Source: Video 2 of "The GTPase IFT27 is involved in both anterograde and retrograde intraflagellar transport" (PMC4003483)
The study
The authors examine what IFT27 does in intraflagellar transport (IFT), the motor-driven movement of protein complexes in cilia and flagella. They use inducible RNAi against IFT27 in cultured procyclic trypanosomes, tagged IFT27 and mutated versions of it.

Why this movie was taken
It follows an RNAi-resistant IFT27 fused to YFP at its C-terminus, expressed in the IFT27 RNAi cell line. Grey/white signal is YFP fluorescence, so it reports only the tagged copy. Two conditions were filmed: non-induced (endogenous IFT27 also present) and RNAi induced for 3 days (endogenous IFT27 targeted). The first and last frames show different single cells, so the clips probably follow one another, likely non-induced first; no label in these frames confirms this. Live time-lapse epifluorescence at room temperature, one image every 250 ms for 30 s per acquisition; many frames in the file are repeats, so playback timing is uncertain. No scale bar or clock is visible in these frames.

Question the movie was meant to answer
Where is the tagged IFT27 in the cell, does it move and how, and does this differ between the two conditions?

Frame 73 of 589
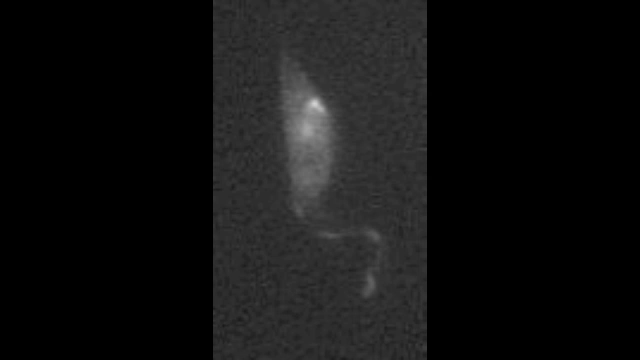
This procyclic trypanosome keeps tagged IFT27 in two connected pools: a diffuse one in the cell body and a concentrated one at the base of its single flagellum and along it. The brightest spot lies toward the tapered posterior end, where the flagellum emerges, so it probably marks the basal body region where IFT proteins gather before entry. The flagellum normally runs attached along the body to the anterior end. Here it curves away from the bright part of the body carrying IFT27::YFP in uneven patches, with one at the far tip. A faint haze continues beside its first half, probably the thin anterior end of the body, so only the distal part need be free. The softer spot inside the body is ambiguous: it could be flagellum out of focus or a local cytoplasmic accumulation.

In other work, kinesin-2 carries IFT trains to the tip and dynein brings them back, delivering tubulin and other cargo. IFT27 is a small GTPase that pairs with IFT25 in the IFT-B complex. The patches fit IFT27 riding on trains, but one image cannot show movement or direction.

The experiment asks whether the tagged protein still enters and travels when RNAi removes the endogenous copy, which would argue that the fusion is functional. The opening title names this cell as non-induced, so untagged IFT27 may share the trains and YFP would report only part of the total.

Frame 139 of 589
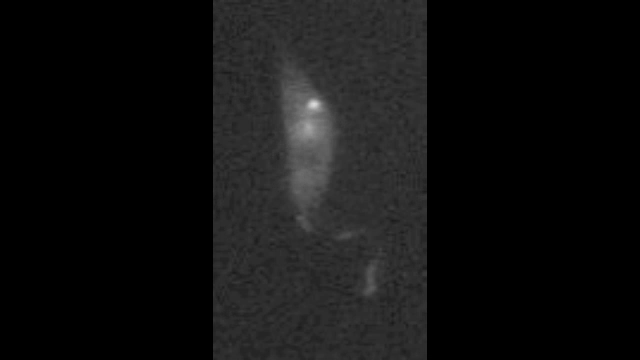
IFT27::YFP is travelling along the flagellum as discrete trains heading mainly toward the tip. A patch that begins where the flagellum clears the bright part of the body advances beside the faint anterior end, the patch ahead of it rounds the bend and enters the distal stretch, and a third, already on the bend, moves into the tip segment. By the current frame another has appeared behind them, and the bend is nearly dark between trains. The flagellum's path barely changes, so beating does not explain this movement. The likely driver is kinesin-2 carrying IFT-B complexes that include tagged IFT27.

The base stays bright and changes from elongated to compact, perhaps because a train left, although a focus change could look similar. The tip region also keeps its signal, consistent with trains arriving and being remodelled there. No return traffic is clear; in other work on trypanosomes retrograde trains are smaller, fainter and about twice as fast (PMC4015504), so this sampling could miss them. The softer body spot stays put, which argues against it being a moving train.

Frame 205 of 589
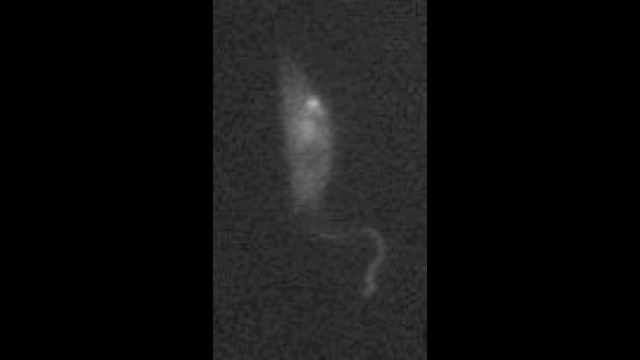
IFT27::YFP keeps moving toward the flagellar tip, and a run of trains now passes from the bright body edge into the distal flagellum. The patch near the body and the one ahead of it merge into a nearly continuous stretch. Its front then rounds the previously dark bend and reaches the tip segment, while its rear clears the body edge. The current frame shows the reverse of the last pattern: the bend is filled and the stretch next to the body is almost empty. The flagellum holds nearly the same curve, so this is transport along the axoneme, probably by kinesin-2.

The long signal probably contains several trains too close to resolve, perhaps overlapped by faint returning ones, but no distinct patch can be followed back toward the body. The dark stretch behind the run is like the gaps between earlier trains, so it need not mean that departures have become uneven. The base pool persists but looks dimmer and slightly drawn out along the body edge. The whole body dims by a little under a tenth over the same interval, so bleaching explains part of this; a train leaving or a focus change could add to it.

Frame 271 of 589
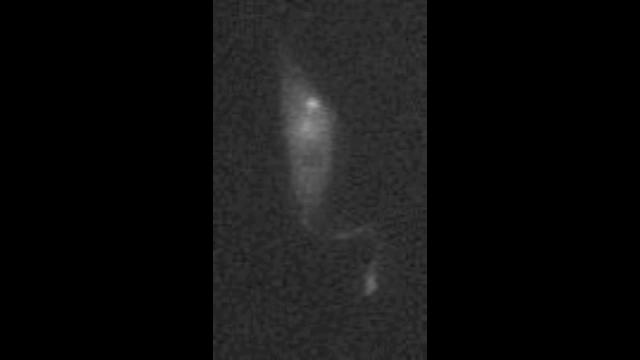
The flagellum is receiving IFT27::YFP trains in fairly regular succession, and their cargo of tagged protein is building up at the tip. The train just past the bright body edge crosses to the bend, rounds it and enters the distal segment as the one ahead reaches the end. Behind it, a second train emerges beside the body and has now nearly reached the bend, with faint signal behind it that may be a third.

The tip pool becomes brighter and more compact while the stretch behind it fades. It gains about half its signal while the cell body loses about a twentieth to bleaching, so trains are probably arriving faster than tagged protein leaves; a focus change at the tip could contribute. In other work on trypanosomes, IFT proteins stay at the tip for about 3 to 4 seconds before returning (PMC4015504), so an excess of arrivals would show there for a while. No returning patch can be followed here. The base pool stays bright and compact even as trains keep appearing, consistent with a reservoir that is replenished or only slowly drawn down.

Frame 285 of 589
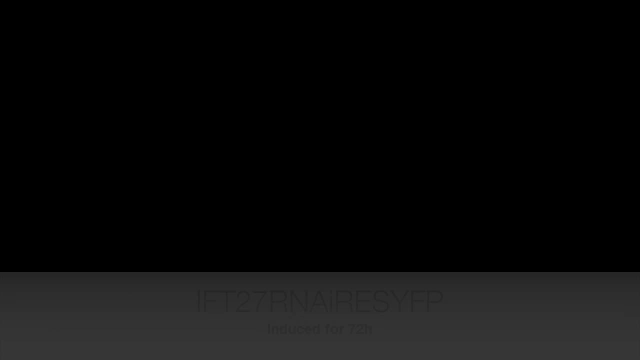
In its last moments, the first cell is still sending IFT27::YFP trains outward. The faint signal beside the body strengthens into a distinct patch moving away from it, supporting my tentative third train, while the one ahead spreads into the bend. The base and tip pools stay bright, so tagged protein is still held at both ends as trains run between them, with no return patch resolved.

The non-induced clip ends here and the title for the condition induced for 72 h begins to appear. In the next cell, RNAi should have depleted endogenous IFT27 and spared the resistant copy. Procyclic cells divide several times in three days, so most flagella will have been built under knockdown. If the fusion works, it should sustain a long flagellum with moving trains. If not, flagella might be short, because IFT is needed to build them. Comparing brightness between two single cells will say little, since expression varies.

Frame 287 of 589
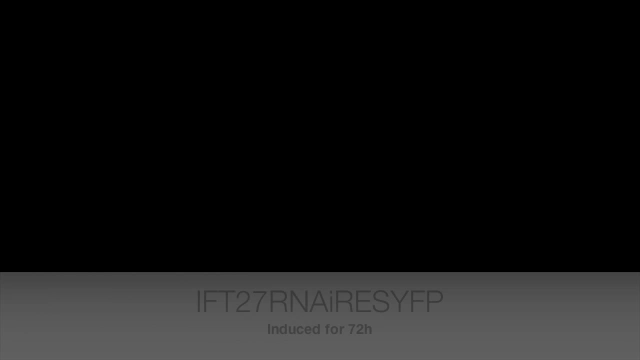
No cell is in view during this interval, so IFT27::YFP cannot be followed. Only the title for the induced condition appears, naming the RNAi-resistant YFP fusion and 72 h of induction. The dark field is therefore a break between clips and does not mean that tagged protein has been lost.

Beyond flagellum length, the distribution of tagged protein in the next cell will be informative. In other work on trypanosomes, losing anterograde IFT leaves very short flagella with little IFT protein inside, whereas losing retrograde IFT leaves short flagella swollen with trapped IFT material. A fusion that replaces endogenous IFT27 should avoid both outcomes, with a base pool and discrete trains running along a long flagellum. Some signal at the tip would not by itself indicate failed return, since the first cell held a tip pool too.

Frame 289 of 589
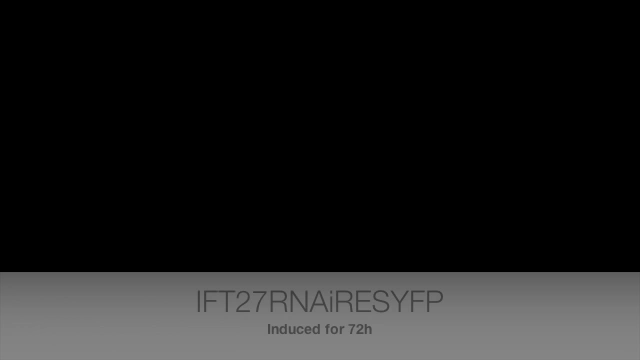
No cell has appeared yet, so tagged IFT27 still cannot be followed. Only the title for the 72 h induced condition brightens, and this says nothing about the protein's level or movement.

One limit applies to the coming clip. YFP marks only the RNAi-resistant copy, so the clip cannot itself show that endogenous IFT27 is gone; that needs separate evidence, such as a blot, or the short flagella expected in knockdown cells without the rescue copy. If knockdown worked, most IFT27 on the trains should now be tagged, because less untagged protein competes for IFT25 and for places in the IFT-B complex. Trains might then stand out more clearly against the cell body, although the difference could be lost in the variation between single cells.

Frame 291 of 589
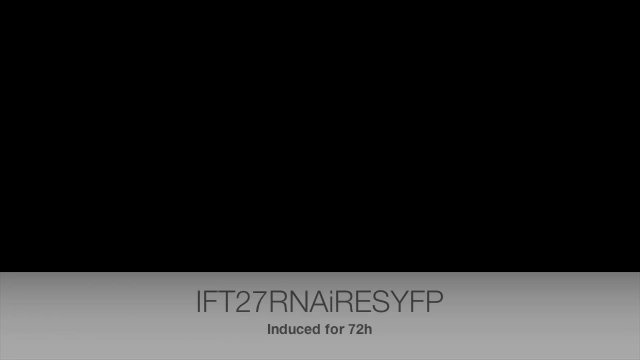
The induced cell has still not appeared. Only its title continues to brighten, so these frames show nothing about where tagged IFT27 is or whether it moves.

One caution applies to reading flagellum length in the next cell. A dividing trypanosome keeps its old flagellum and builds a new one beside it, so one daughter inherits the old structure. In other work on trypanosomes, blocking IFT stops new flagella from forming, while existing ones can keep their length for a long time. After 72 h, most flagella should have been assembled under knockdown, but a single long one could be a survivor from before induction. Trains of IFT27::YFP moving along it would therefore be better evidence than length alone that the fusion still joins active IFT, although proof of rescue would need many cells.

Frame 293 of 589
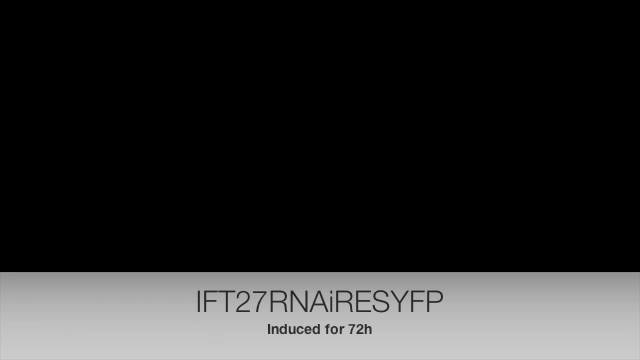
The induced cell is still out of view and only its title brightens further, so this interval gives no new evidence about where tagged IFT27 sits or how it moves.

The first cell sets a limit on the coming comparison. Its trains could be followed toward the tip, but none could be followed back, so similar outward trains in the induced cell would support only the anterograde half of IFT. Return transport would have to be judged indirectly. If dynein-driven return failed, tagged protein should probably keep accumulating along the flagellum until separate trains were hard to distinguish. Dark gaps that reopen between successive trains would argue against such a build-up, though they would not show returning trains directly.

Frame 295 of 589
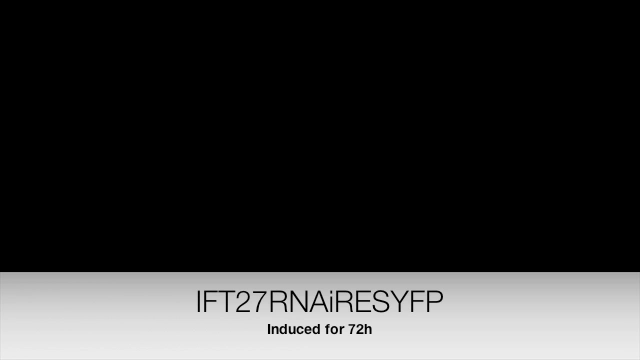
The induced cell is still not in view and only its title brightens, so this interval says nothing new about tagged IFT27 or its movement.

The tag also limits what the next clip can reveal about train composition. IFT27::YFP follows one IFT-B subunit, so a moving patch would show that this subunit is on a train, but not whether the IFT-A complex or the dynein needed for return travels with it. In other work, kinesin-2 carries inactive dynein out to the tip as cargo, so a train could move outward normally yet lack its means of return. Discrete trains in the induced cell would therefore fit a working fusion, but a full set of partners would have to be checked by labelling IFT-A or dynein in the same cells.

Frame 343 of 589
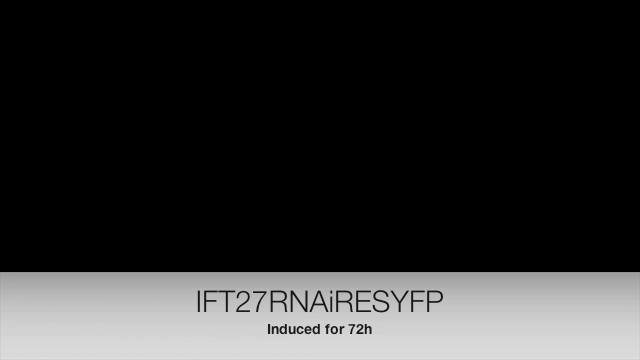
The induced cell is still not in view. Its title has only begun to dim, which suggests the clip is about to start, so this interval adds nothing about where tagged IFT27 is or how it moves.

IFT27 being a small GTPase raises one more point for the next cell. Many small GTPases change partners as they switch between GTP- and GDP-bound forms, so a bulky tag could weaken IFT27's binding without making it unstable. The first cell already shows that the fusion can join trains, but untagged IFT27 was present there and could have kept the trains themselves assembled and moving. After knockdown that support should be much weaker. If the fusion cannot sustain IFT alone, trains should become rare or stop and the tagged protein should probably lie diffuse in the cell body, whereas a base pool feeding moving trains would show that it can work as the main source of IFT27. YFP cannot report which nucleotide IFT27 carries; the mutated versions are better suited to test that.

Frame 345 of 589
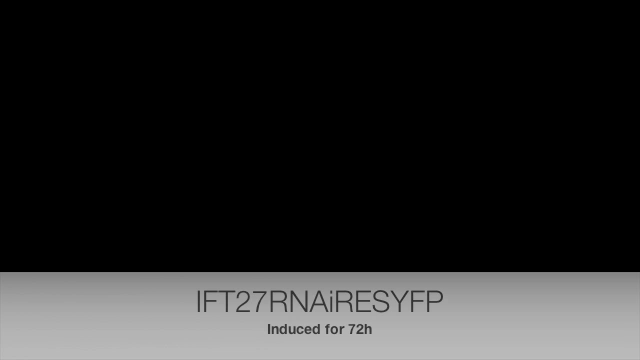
The induced cell is still not in view. Its title only dims further, so these frames say nothing about where tagged IFT27 is or whether it moves.

The 72 h wait matters because RNAi destroys IFT27 mRNA, not the protein already made. Existing protein has to be degraded or shared out between daughters. In other work, procyclic trypanosomes double roughly every 10 to 12 hours, so if growth stays near normal, about six divisions would dilute even a stable protein to a few percent of its starting level. The recoded mRNA escapes degradation, so the cell keeps making IFT27::YFP throughout. Any trains in the next cell would therefore probably depend mainly on the tagged copy, provided that knockdown was efficient in that individual cell, which YFP cannot show.

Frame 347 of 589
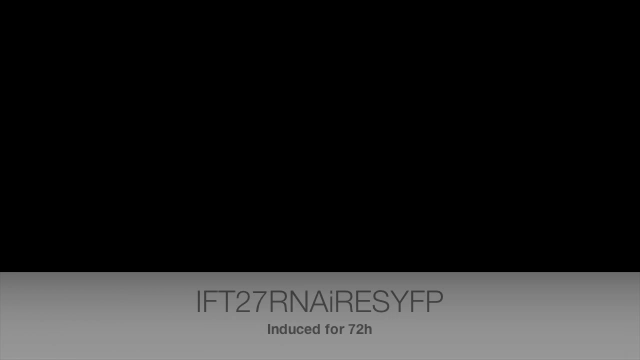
The induced cell is still not in view. Its title only dims further, so this interval gives no evidence about where tagged IFT27 is or whether it moves.

When the cell appears, how often trains pass may say more than how bright they are. Train frequency depends on how readily IFT complexes assemble and enter at the base, whereas train speed depends mainly on the motors. A fusion that joins IFT-B poorly could therefore produce fewer or fainter trains that still travel at normal speed. The first cell gives the reference: its trains follow one another about every seven or eight images and need roughly 22 images to cover the flagellum from the bright body edge to the tip. If successive images are 250 ms apart, that is a train about every 2 seconds and a passage of about 5.5 seconds. There is no scale bar, so speeds in micrometres stay approximate, but passage times can be compared between cells. One cell per condition would still miss modest differences.

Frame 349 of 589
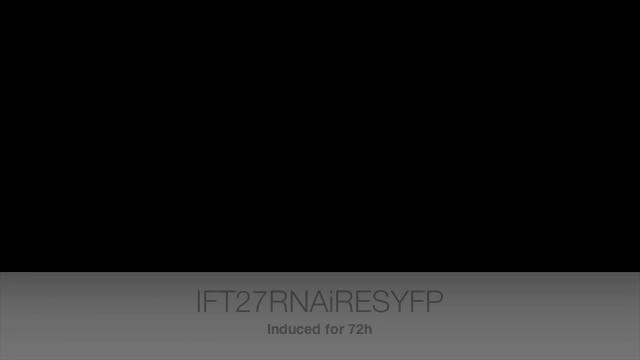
The induced cell is still not in view. Its title only dims further, so this interval says nothing about where tagged IFT27 is or whether it moves.

When the cell appears, the diffuse signal in its body will need cautious reading. IFT proteins are made in the cytoplasm, so some body signal is expected even if the fusion works. If the recoded gene makes more IFT27::YFP than IFT25 and the rest of IFT-B can bind, the surplus would probably stay in the body while the flagellum receives normal trains. A bright body would therefore not by itself mean that entry has failed. The more telling features would be a concentrated base pool and discrete patches leaving it along the flagellum, as in the first cell.

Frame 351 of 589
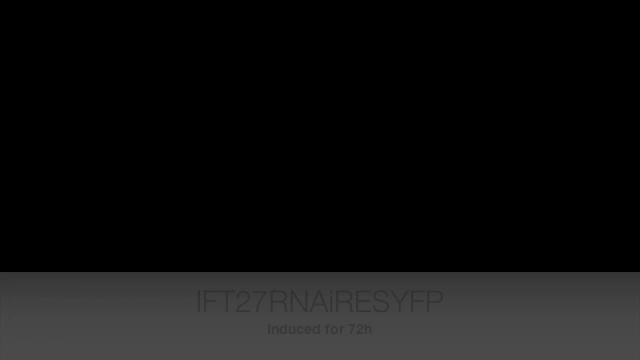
The induced cell is still not in view. Its title only dims further, so this interval says nothing about where tagged IFT27 is or whether it moves.

Cell-cycle stage could help if the next cell happens to be dividing. A trypanosome preparing to divide carries an old and a new flagellum fed from the same cytoplasm, and the new one must have been built recently, under knockdown. IFT27::YFP trains entering a growing new flagellum would therefore be stronger evidence that the fusion supports assembly than trains in a single flagellum of unknown age. If the cell has only one flagellum, as the first appeared to, its age will remain uncertain and moving trains will be the main evidence.

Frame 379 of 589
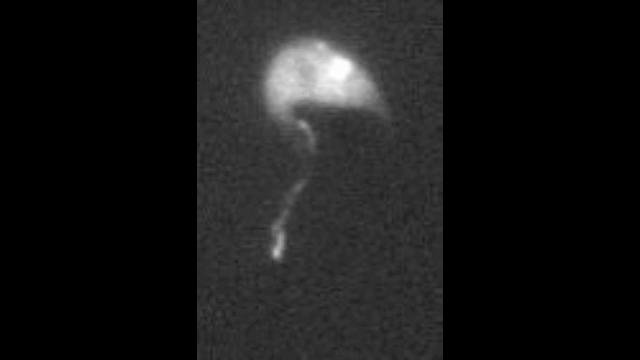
The induced cell carries IFT27::YFP in the same pools as the first: a concentrated one near the flagellar base and patches along a long flagellum. After 72 h of RNAi, the tagged copy therefore occupies the flagellum out to its far end, as expected if the fusion can replace endogenous IFT27, though its presence alone does not show that new protein is still entering. The brightest spot lies toward the tapered posterior end, so it probably marks the basal body region. The dimmer round area anterior to it may be the nucleus, if it excludes the protein.

Beyond the bright part of the body, a patch where the flagellum curves away and fainter signal farther out are separated by a nearly dark gap, and the tip is brightest. As in the first cell, a faint haze runs beside the proximal stretch and is probably the thin anterior end of the body. The unevenness fits separate trains and argues against the flagellum being filled with trapped IFT material, but this single view cannot show movement. The bright cell body may hold surplus fusion protein not bound into trains. Only one flagellum is evident, so its age remains unknown.

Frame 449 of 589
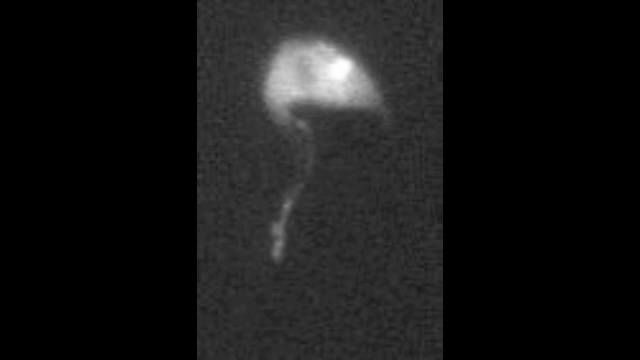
The induced cell is running IFT27::YFP trains outward along its flagellum, so after 72 h of RNAi the tagged copy still joins active transport. The train just beyond the bright body edge advances through the first curve and reaches the tip segment. A second emerges past a stationary spot at that edge, follows the same route and now approaches the tip segment too. The flagellum holds its curve, so this is movement along the axoneme, probably driven by kinesin-2.

Behind the second train, the proximal flagellum is nearly dark again, arguing against the build-up expected if return failed. The tip pool also loses about two fifths of its signal and spreads, even as trains approach. The cell body fades by only a few percent, so bleaching cannot explain this; protein is probably leaving, perhaps carried back by dynein, although the tip tilting out of focus could contribute and no returning patch can be followed. The base pool stays bright, consistent with a reservoir, but it is too bright to grade, so small losses would be hidden.

Outward traffic thus resembles the first cell's, supporting a functional fusion, but one cell cannot prove rescue or show how complete its knockdown was.

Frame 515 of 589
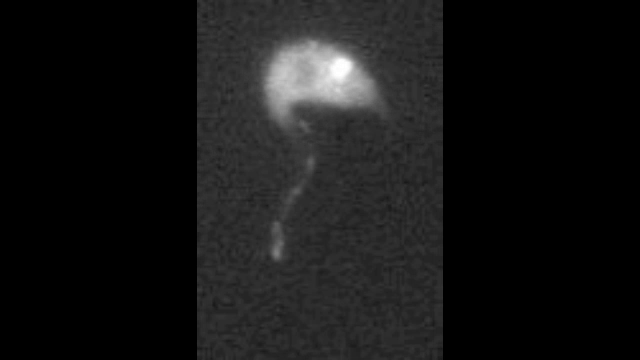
The induced cell completes a delivery of IFT27::YFP, pauses, and then sends two more trains outward in quick succession, so the tagged copy is supporting repeated anterograde transport. The train near the tip segment merges into the tip pool, which becomes brighter and more compact and then fades and lengthens. This rise and fall fits trains arriving and being remodelled before dynein removes their protein, although focus could contribute and no returning patch can be followed.

The flagellum between the body and the tip segment stays nearly dark for the first third of the interval, apart from faint signal, while a stationary spot remains where the flagellum curves away from the bright body. That spot does not travel, so it is probably a fixed part of the flagellum overlapping the body or seen end-on rather than a paused train. Two trains then pass it, one close behind the other, and are the two patches now in the middle of the flagellum. Departures in this cell therefore come in clusters with a lull between them. The base pool remains bright, consistent with a reservoir that keeps supplying trains. Signal remains patchy rather than filling the flagellum, further weakening the case for failed return.

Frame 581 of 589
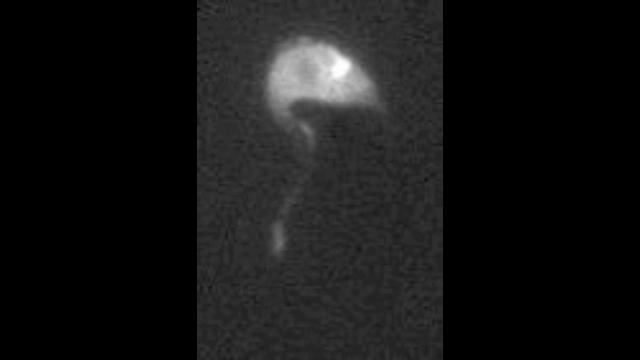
The induced cell is still sending IFT27::YFP trains outward as the clip nears its end. The two patches in mid-flagellum move on to the tip segment, and a third train follows them from the first curve along the same route, after which the proximal flagellum darkens. The next train is the clearest: it runs along the anterior edge of the body, where the flagellum is still attached, clears the bright part of the body and is now on the first curve. Trains here therefore arrive from the attached flagellum already formed.

That train comes into view just as the cell's focus or posture shifts: within one image the body outline tightens, the dim nuclear area sharpens, the stationary spot at the body edge fades and the tip dims. Its first brightening may owe something to this shift, but its later outward progress does not. The same shift makes the base pool's change from round to wedge-shaped poor evidence for a departing train, and probably adds to the dimming of the tip pool. The tip pool had already been fading beforehand and only partly regathers as trains reach it, so protein is probably still being removed.

In both cells the fusion shows a base pool, a tip pool and repeated outward trains. This supports functional replacement of endogenous IFT27, but retrograde movement remains unresolved and knockdown needs separate evidence.

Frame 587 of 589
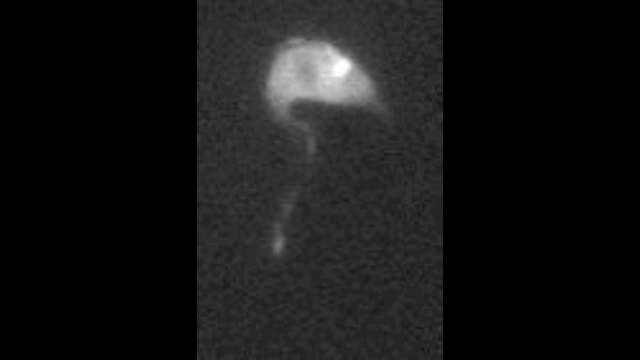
The induced cell is still moving IFT27::YFP outward as the clip closes. The train on the first curve advances a short way, as expected from a single new image, and is now a compact patch on the straighter part just beyond it, with only a faint trail back toward the body. The curve itself stays in place, so this is again transport along the axoneme, probably by kinesin-2.

Nearer the tip, the pool draws in toward the very end, while faint signal farther back becomes a broader patch. That patch could be another train arriving or protein leaving the tip, and this short interval cannot separate them. It is the kind of ambiguity that keeps return transport unresolved.

The base pool stays wedge-shaped and bright, with no train seen leaving it. Its persistence still fits a reservoir, and outward traffic continues to the end under RNAi induction, much as in the first cell.

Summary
IFT27::YFP in these trypanosomes occupies a diffuse pool in the cell body, a bright pool near the flagellar base and a variable pool at the tip. Discrete trains run between base and tip, probably carried outward by kinesin-2 as part of IFT-B. In the first cell, titled non-induced, patches leave the bright part of the body, round the bend and reach the distal flagellum (frames 73–282). The tip pool brightens and becomes more compact by frame 271. A second title announces 72 h of induction (frames 285–352). The induced cell keeps the same pools (frame 379) and sends out successive trains (frames 379–587), including one followed from the attached flagellum onto the first curve by frame 581. Its tip pool brightens when a train merges (around frame 469) but loses about half its signal over the clip, while the body loses only about a tenth and dark gaps reopen between trains. Protein is therefore probably leaving the tip, although I could follow no returning train. In both cells a train needs about 20–22 images to cover the flagellum from the bright body edge to the tip. If images are 250 ms apart this is 5 to 5.5 s, roughly 2 to 2.5 µm/s for a normal flagellum of about 22 µm, close to the 2.4 µm/s reported for trypanosome IFT (PMC4015504). Without a scale bar this remains an estimate.

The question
The movie answers this partly. Location is clear: tagged IFT27 is in the body, at the flagellar base, along the flagellum and at the tip in both conditions (frames 73 and 379). Outward movement is also clear, as successive trains in frames 73–282 for the first cell and 379–587 for the induced cell, with similar passage times. Return movement is not resolved in either. Regular returning trains more than about 60% as bright as the brightest outward ones should have been detectable, but fainter ones would be missed, and trypanosome retrograde trains are known to be smaller, fainter and about twice as fast (PMC4015504). The induced cell's body looks brighter, but two single cells cannot separate treatment from variable expression. The result supports a functional fusion, but the movie cannot show how far endogenous IFT27 was depleted or prove rescue across the population.

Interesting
1. The tip pools change in opposite directions: the first cell's gains about half its signal (frames 205–271), while the induced cell's falls by about half overall (frames 379–587). Tip content may follow the momentary balance of arrivals and departures. Confidence is moderate, since a change of focus or posture near frame 550 adds to the later dimming. Photobleaching the tip and timing recovery against arrivals, with faster imaging, would test this and might reveal retrograde trains.

2. Trains pass about every seven or eight images in the first cell, but in the induced cell the spacing runs from about three to eleven, with a lull near frames 451–475. Entry may be less regular when the tagged copy is the main source of IFT27, or this may be ordinary variation. Confidence is low with one cell each. Counting departures in many cells of both conditions would test it.

3. The first cell holds a softer, stationary spot in its body, anterior to the base pool, and I saw no clear equivalent in the induced cell. It could be a cytoplasmic accumulation or out-of-focus flagellum. Confidence is low. Optical sectioning with axoneme, basal body and DNA markers would distinguish these. Both cells also look as if a long flagellum extends beyond a short body, but a faint taper beside its first half is probably the thin anterior body, so the truly free part may be much shorter.

